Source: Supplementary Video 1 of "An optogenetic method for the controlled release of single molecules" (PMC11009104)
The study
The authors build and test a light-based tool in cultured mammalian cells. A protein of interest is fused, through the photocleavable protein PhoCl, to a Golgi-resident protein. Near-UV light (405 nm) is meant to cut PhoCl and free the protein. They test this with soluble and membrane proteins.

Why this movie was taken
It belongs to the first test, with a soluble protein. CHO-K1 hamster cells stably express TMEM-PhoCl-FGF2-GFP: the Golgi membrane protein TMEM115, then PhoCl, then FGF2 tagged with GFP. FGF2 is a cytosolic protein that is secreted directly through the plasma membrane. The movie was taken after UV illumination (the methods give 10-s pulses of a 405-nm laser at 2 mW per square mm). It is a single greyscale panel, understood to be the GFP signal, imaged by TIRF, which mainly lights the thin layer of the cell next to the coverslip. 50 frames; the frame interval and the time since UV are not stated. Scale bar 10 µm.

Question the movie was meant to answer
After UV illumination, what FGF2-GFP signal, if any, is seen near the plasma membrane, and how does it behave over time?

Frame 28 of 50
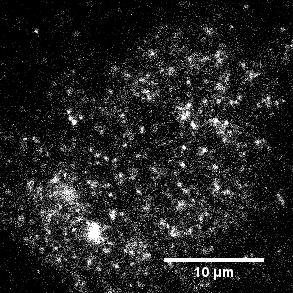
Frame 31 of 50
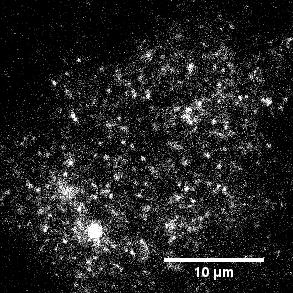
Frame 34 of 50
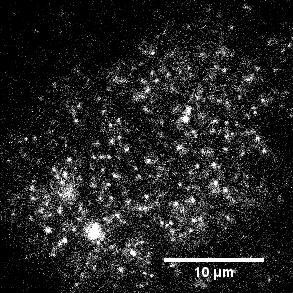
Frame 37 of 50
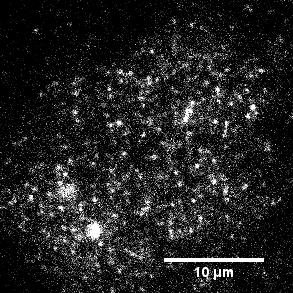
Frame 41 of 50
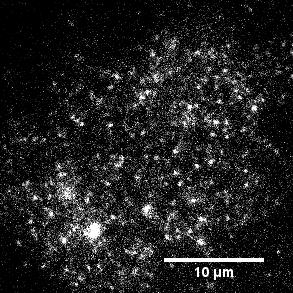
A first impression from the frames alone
One central body condenses, straightens into a rod, lengthens, branches into arms and then breaks up. The frames show a continuous sequence at one place. A patch condenses to a two-lobed body by frames 33-34, becomes a straight rod by frame 36, and is about 2 µm long in frame 37. It branches in frame 38 and is haze with small spots by frame 40. The background predicts small recruitment puncta and does not mention micron-long bodies that branch. My inference is a tubulating endosome or Golgi-derived membrane carrying uncleaved TMEM115-PhoCl-FGF2-GFP. Less likely, FGF2 may be decorating a membrane tubule or fold, or a heparan sulfate-rich fibril under the cell. If the structure holds uncleaved reporter, not all near-membrane signal is released FGF2.

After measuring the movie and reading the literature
Short-lived rod of FGF2 signal near membrane
In one cell, after light was used to free FGF2, the glow at one bright spot on its underside briefly formed a rod 1.3 to 2.4 micrometres long; whether this is released FGF2 crowding a patch of membrane, which I favour, or a membrane tube cannot be settled from this movie.

Not tested, and not testable here: what the rod is made of. There is no marker for the Golgi anchor, endosomes or membrane, and no second FGF2 movie. What follows is one event in one cell.

Released FGF2 should reach the inner face of the plasma membrane as small moving spots. The first reader saw one body condense, become a rod, lengthen, branch and break up, perhaps a tubule with uncleaved reporter.

The rod is real in the pixels. It gives the four strongest elongated signals outside the saturated round patch and keeps its direction for eight frames, the longest run at the three stricter thresholds and a tie at the loosest. It is about 1.3-1.6 µm long, then 2.4 µm in frame 37.

Part of the sequence also holds. A repeat test in a tight window reversed my first result: from frame 33 to 37 the pattern is inherited more than at most places, 0.64 against 0.39, and just above the top 5% of equally bright places, 0.63. Between frames 32 and 33 the surrounding haze halves while the rod strip stays steady, so 'condensing' is fair. But the links into frame 33 and out of frame 37 are weak, and the branching is one frame of spots in three arms. A hotspot remains afterwards.

Could unconnected molecules do this? Simulated moving spots produce equally long runs in 1-4% of regions with settings nearest the data, 5-16% with more persistent settings, and 0 of 148 for the strictest run in a faster setting. Overlap is possible but strained. A brief linear fold that gathers FGF2 is at least as likely, though the averaged hotspot is nearly round and not aligned with the rod.

The uncleaved-tubule idea is not excluded. Against it, Figure 1d, apparently of this cell, is dark at the site before UV, but that is one still of unknown contrast and delay. If frames are about 0.05 s apart, as Supplementary Fig. 2 suggests, the lengthening is too fast for a growing tubule; the interval is not stated.

The parts of the paper I read report mobile spots only. The nearest paper opened, PMC3398970, shows patchy FGF2 binding outside cells at similar scales. The short rod at a post-release hotspot is what remains new.

Verdict: a real, brief rod in one cell; released FGF2 at a membrane hotspot is favoured at about 65%, uncleaved carrier about 20%.

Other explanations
1. Endosome or Golgi-derived carrier or tubule holding uncleaved reporter: about 20%. For: near-resolution width, steady direction, coherence in f33-37, sudden loss of haze; the bright bodies in Fig. 1d show reporter-positive structures already in the TIRF field before UV; a CD8 chimera carrying the TMEM115 Golgi signal shows some punctate and surface signal. Against: site dark before UV, but this is one still with unknown contrast and delay, and a carrier could arrive later. Weak links at f32/33 and f37/38. If frames are about 0.05 s apart, as the Supplementary Fig. 2 traces suggest, lengthening would be nearly 20 µm/s, too fast for motor-driven growth (established knowledge); this movie's interval is not stated, so it is inference.

2. FGF2 outside the cell on a heparan sulfate fibril: about 8%. For: uneven heparan sulfate binding of FGF2 is known. Against: a fixed fibril should leave a lasting line; the time-averaged site is nearly round.

3. Something else, such as focus change or membrane approaching the glass locally: about 5%; untested.

4. Drift, noise or clipping alone: about 2%; drift excluded.

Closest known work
Nearest opened: PMC3398970 (passages): gold-labelled FGF2 in fibroblast pericellular matrix; binding sites uneven from 22 nm to several µm, mostly confined motion, some paths reused. Same: patchy FGF2 binding at micron scale. Differs: added from outside, extracellular, no rod. What is left as new: a micron-long, roughly 5-8-frame elongated FGF2-GFP signal at a hotspot after uncaging, in one cell.
PMC7096399 (passages): TIRF of inner-leaflet FGF2-GFP spots at 100 ms/frame; no rod in passages found.
PMC8986318 (passages): FGF2-GFP TIRF in CHO cells, glypican-1; no rod in passages found.
PMC12669245 (passages): PI(4,5)P2 gathers at FGF2 oligomers; no tubules in passages found.
PMC5537229 (passages): PI(4,5)P2-dependent plasma membrane tubules in induced COS1 cells; no FGF2.
PMC4077589 (passages): TMEM115 in Golgi; tubule-like structures after brefeldin A, not near-membrane rods.
PMC9010882 (search abstract only, not opened): ordered nanodomains for FGF2 secretion.

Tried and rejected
My first continuity test (29-px window, six chosen pairs, 0.42 against 0.418 elsewhere) is withdrawn: the window diluted the rod and the pairs included both weak links. Tighter windows give the opposite, modest result. 'Stationary hotspot' is withdrawn: the centre shifts about 0.8 µm. First null, spots redrawn every frame: matched-variance 99th percentile 107, passed by f30, 33, 34, 36, 37; replaced because it has no persistence. Moving-spot nulls did not match variance and correlation exactly. Comparison with Video 2 by rod-to-spot ratio: dropped, density too different. Before-UV brightness at the site: judged by eye only, figure pixels were not available to the scripts.

